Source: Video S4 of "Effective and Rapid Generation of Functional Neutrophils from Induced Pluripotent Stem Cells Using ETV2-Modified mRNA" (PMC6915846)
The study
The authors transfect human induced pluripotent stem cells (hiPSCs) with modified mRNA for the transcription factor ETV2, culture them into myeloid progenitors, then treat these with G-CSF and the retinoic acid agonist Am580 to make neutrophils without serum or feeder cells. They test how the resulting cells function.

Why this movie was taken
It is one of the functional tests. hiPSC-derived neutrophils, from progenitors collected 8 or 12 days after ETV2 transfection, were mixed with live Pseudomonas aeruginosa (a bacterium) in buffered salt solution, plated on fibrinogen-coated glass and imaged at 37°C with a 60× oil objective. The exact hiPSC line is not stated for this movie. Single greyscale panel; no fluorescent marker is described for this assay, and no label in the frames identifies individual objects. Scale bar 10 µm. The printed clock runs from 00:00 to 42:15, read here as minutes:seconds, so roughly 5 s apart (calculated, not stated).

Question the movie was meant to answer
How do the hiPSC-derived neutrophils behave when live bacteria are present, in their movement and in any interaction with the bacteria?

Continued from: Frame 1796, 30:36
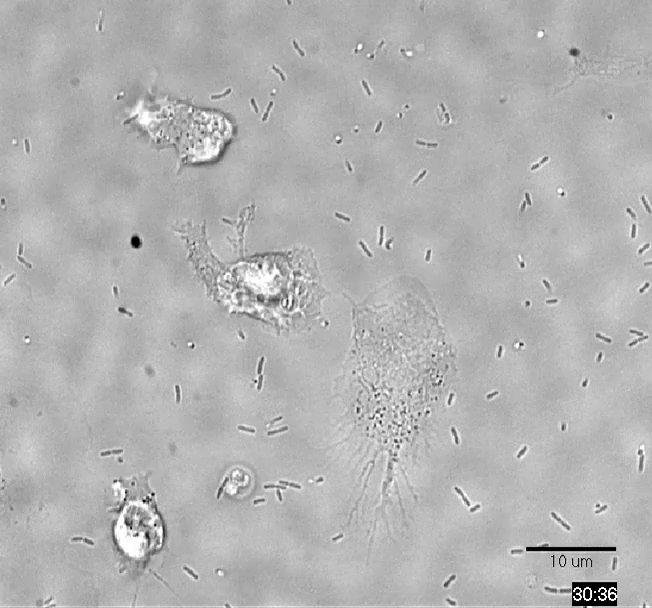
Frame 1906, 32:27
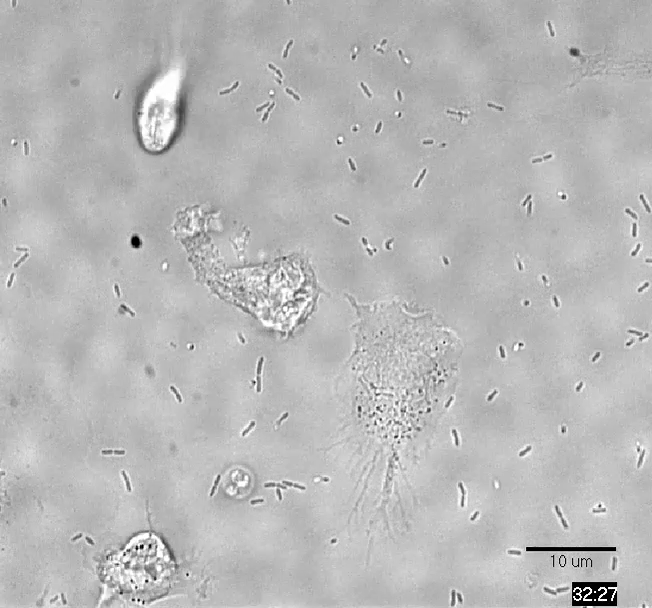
The newcomer neutrophil loses its grip, so the settling I described earlier was only temporary. It bunches up by 31:11, hangs on by a narrow foot at 31:31 and has withdrawn it by 32:06. Its protrusions, blurred because they rise off the glass, point one way, then another. Actin growth is evidently active, but with weak adhesion it produces little traction. The rod at its front is lost among ruffles, with no proven uptake.

The upper-left neutrophil raises ruffles on its lower side, folds them in by 31:51 and contracts its veil. Its anchored tail, already ruffling slightly at 31:11, grows a ruffled head from about 31:46 while the other tail shrinks, suggesting Rac-driven actin assembly has restarted at the rear, creating a competing front.

The lower-centre neutrophil withdraws its smooth sheet about 2 µm by 30:56, then ruffles there without moving its body.

The lower-left neutrophil reverses and spreads a granular sheet that reaches a rod by 31:36. The rod pivots at the margin, still visible at 31:46, and is gone at 31:51 as the sheet widens past its place. The sheet then partly retracts without a rod reappearing, so capture is possible, but the rod may equally have come loose.

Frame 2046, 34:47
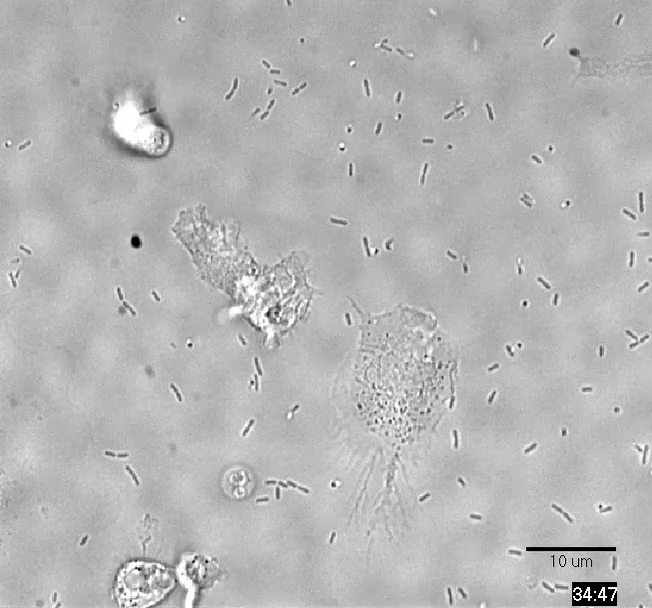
The upper-left neutrophil widens its rear outpost rather than choosing a direction. By 34:02 the ruffles on its old tail have flattened and the narrow stalk has filled in from about 3 to 7 µm wide, but the far tip gains almost nothing and the second tail vanishes. Thick ruffles then pile up where this lobe meets the granular body, lifting a blurred projection by 34:47. Actin assembly is probably split between competing poles.

The lower-left neutrophil switches fronts. Its arm covers the position of a rod pair by 33:12, then withdraws by 33:37 as ruffles grow on the opposite flank. That flank becomes a lobe joined to the rounded body by a narrow neck. One rod later lies near the pair's old position, so at most partial capture is supported.

The newcomer neutrophil keeps swinging about a small foot, without travelling. A sharply focused rod beside its blurred body at 34:47 isn't evidence of uptake. The lower-centre neutrophil stays anchored, with a rod along its flank.

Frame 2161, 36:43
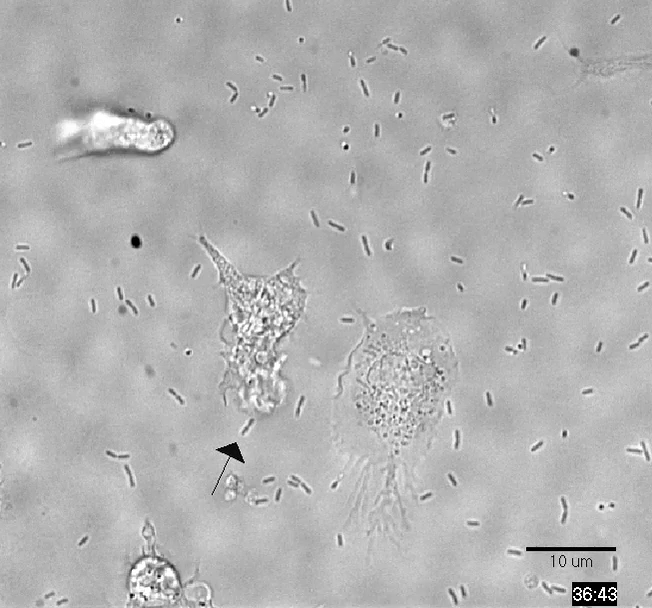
The upper-left neutrophil resolves its competing poles and commits to bacteria. At 35:08 the authors mark a pair of nearly stationary rods just ahead of it; ruffles touch the nearer one by 35:28, pile up over the pair by 36:03, and neither rod is distinct by 36:23. Capture is likely, but closure isn't resolved. The front gains about 7 µm in under 2 min and almost reaches the next marked rod. Meanwhile the rear lobe I called a competing front narrows into a thin tail and its tip retracts about 3 µm, fitting Rac-driven actin growth at the winning pole and RhoA-myosin contraction at the loser. Bacterial cues may have tipped that choice, though this isn't shown.

The newcomer keeps its small foot but stretches to roughly 13 µm, its free end still off the glass. The lower-left neutrophil withdraws its side lobe and rounds up. The lower-centre cell stays anchored and raises a wavy fold along one flank. The nearby round body loses its smooth outline by 35:08, leaving clumped globules, probably a fragment rupturing.

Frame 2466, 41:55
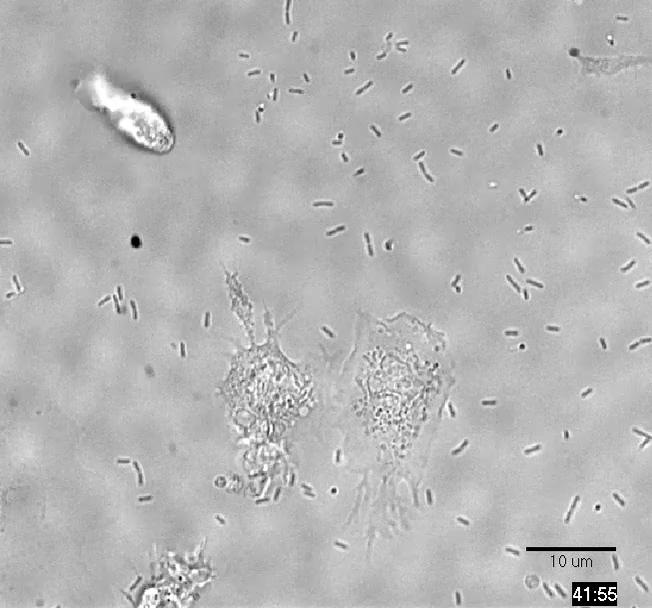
The upper-left neutrophil takes hold of the marked rod, then loses it, and keeps switching direction. Its ruffles wrap the rod from about 37:34 and fold over it by 37:54, but the rod is pushed out by 38:04, lies free by 38:39 and stays just outside for over two minutes. That cup evidently did not seal. A neighbouring rod is touched from 37:34 and lost among ruffles after 38:29, so its capture is possible. The front meanwhile swings sideways, reaching the lower-centre cell by 39:19 as the granular body rounds up, probably through myosin contraction. So "commits to bacteria" in my last note was too strong. After contact, this lobe withdraws to a thin veil by 41:05, and a new ruffled front advances about 6 µm in 50 s into a rod cluster. It pushes the released rod ahead by 2-3 µm, leaving it visible at the rim, and folds over a second rod. Round outlines behind the front could be phagosomes or macropinosomes. The body ends about 8 µm forward, while the thinned tail sprouts branches after 40:15, suggesting renewed actin growth there.

The newcomer lengthens and shortens on its foot without travelling, consistent with contractility but poor traction. The lower-left cell rounds up, then spreads spiky ruffles beside a rod. The lower-centre cell stays anchored.

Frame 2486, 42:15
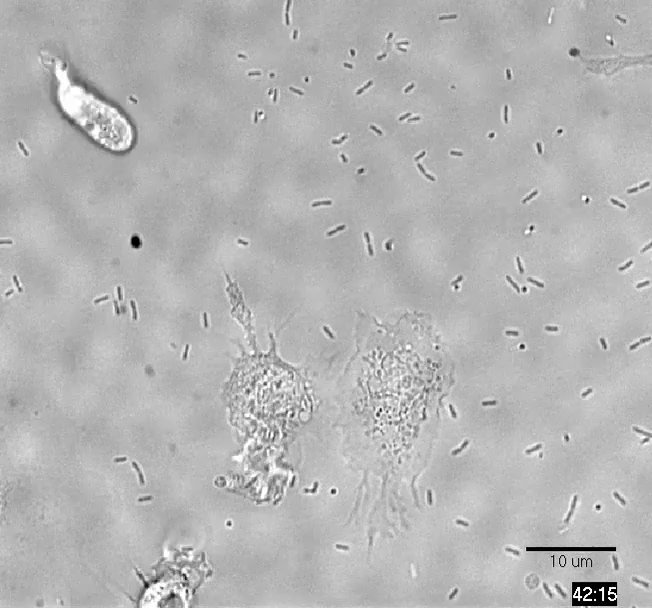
The newcomer neutrophil finally travels. It first contracts: its front veil draws in by 42:05 while the opposite end stays put. By 42:10 it has thrown out a thin arm, and over these last 10 s the whole body slides about 4 µm toward it. This fits actin-driven extension followed by myosin contraction, though at roughly 25 µm/min the loosely held cell may partly be swinging or drifting. A bacterium that lay against its flank stays behind, uncaptured, so touch alone didn't trigger uptake.

The upper-left neutrophil advances little and piles thick ruffles over and between the clustered rods. Several rods, including the one it had pushed ahead, can still be made out within or at the rim of the ruffles. The ruffles also reach the clumped globules. Engulfment may be under way, but none is complete as the movie ends.

The lower-left neutrophil shrinks its ruffled lobe and rounds up; the rod at its flank, visible to 42:05, then blends with a thin process there. The lower-centre cell stays anchored, and many bacteria remain free.

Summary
Neutrophils made from hiPSCs crawl by pushing out actin-rich sheets and ruffles, then contracting the rear against adhesions to fibrinogen, as known for blood neutrophils; the molecular drivers aren't shown here. From 02:40 to 07:11 the lower-centre cell crawls at about 3 µm/min over marked rods, then thickens its edge around another at 08:11. It then stops travelling, but one rod stays visible inside its sheet from 09:12, drifting toward the granules until it fades by 13:18. It later grows a ruffled arm around a pair of rods from 22:47. The upper-left cell is crossed by a rounded second cell in the first minute, repeatedly shifts polarity (12:28, 17:05, 22:32), travels across the field and covers marked rods by 18:30 and 36:23. At 37:54 it folds over another, then pushes it out by 38:04. The lower-left cell alternately spreads, reaches and rounds up, with one likely capture by 25:39. A newcomer, first seen at 25:04, crawls only briefly at 28:50-29:41 and mostly swings on a small foot until 42:05. Bacteria tilt, appear and disappear throughout; countable rods outside the cells rise by roughly half, so the field is not visibly cleared.

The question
The movie answers partly. It clearly shows that these cells polarise, crawl, change direction and physically engage live bacteria (05:25-08:11, 17:05-22:32, 35:08-37:54). Phagocytosis is likely: rods become indistinct beneath ruffles (18:30, 25:39, 36:23), one is retained inside the lower-centre cell and moves inward (09:12-13:08), and ringed bodies with dark contents travel with the upper-left cell (24:59-27:45). Sealed phagosomes and killing are not shown, because without a label a swallowed rod cannot be told from a covered one, and the rod released at 38:04 shows that disappearance alone is not capture. Chemotaxis is suggested by turns toward rods but unproven: rods are everywhere and there is no bacteria-free comparison. A few cells cannot give an uptake rate or compare day 8 with day 12 progenitors.

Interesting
The cells differ in adhesion: one stays widely spread and anchored, others ruffle and turn, and the newcomer barely grips. The paper's chamber-migration movies also mix far-travelling cells with nearly stationary ones, so live bacteria may not be the cause. It could reflect maturation, β2-integrin activation, or a macrophage-like cell among them. Staining the same cells for CD11b, CD16, CD66b and CD14 after imaging, with integrin blockade, would test this.

Contact does not always lead to capture: the upper-left cell wraps a rod and lets it go (37:34-38:39), the newcomer passes over a cluster by 30:36, and the lower-left cell drops two rods by 24:07 but returns to cover one. I'm fairly sure of these failures. Weak recognition without serum opsonins is one guess; in macrophages, dendritic cells and THP-1 cells, unopsonised *P. aeruginosa* is taken up better when it swims (PMC3174259). Comparing opsonised with unopsonised, and motile with non-motile, bacteria carrying a pH-sensitive dye would separate binding from uptake.

Clear vacuoles multiply behind the upper-left cell's ruffles from 22:47 to 24:07, followed by the ringed bodies. The first may be macropinosomes and the second phagosomes; my confidence is low. Fluorescent dextran together with labelled bacteria would distinguish them, and comparison without bacteria would show whether bacteria trigger them.

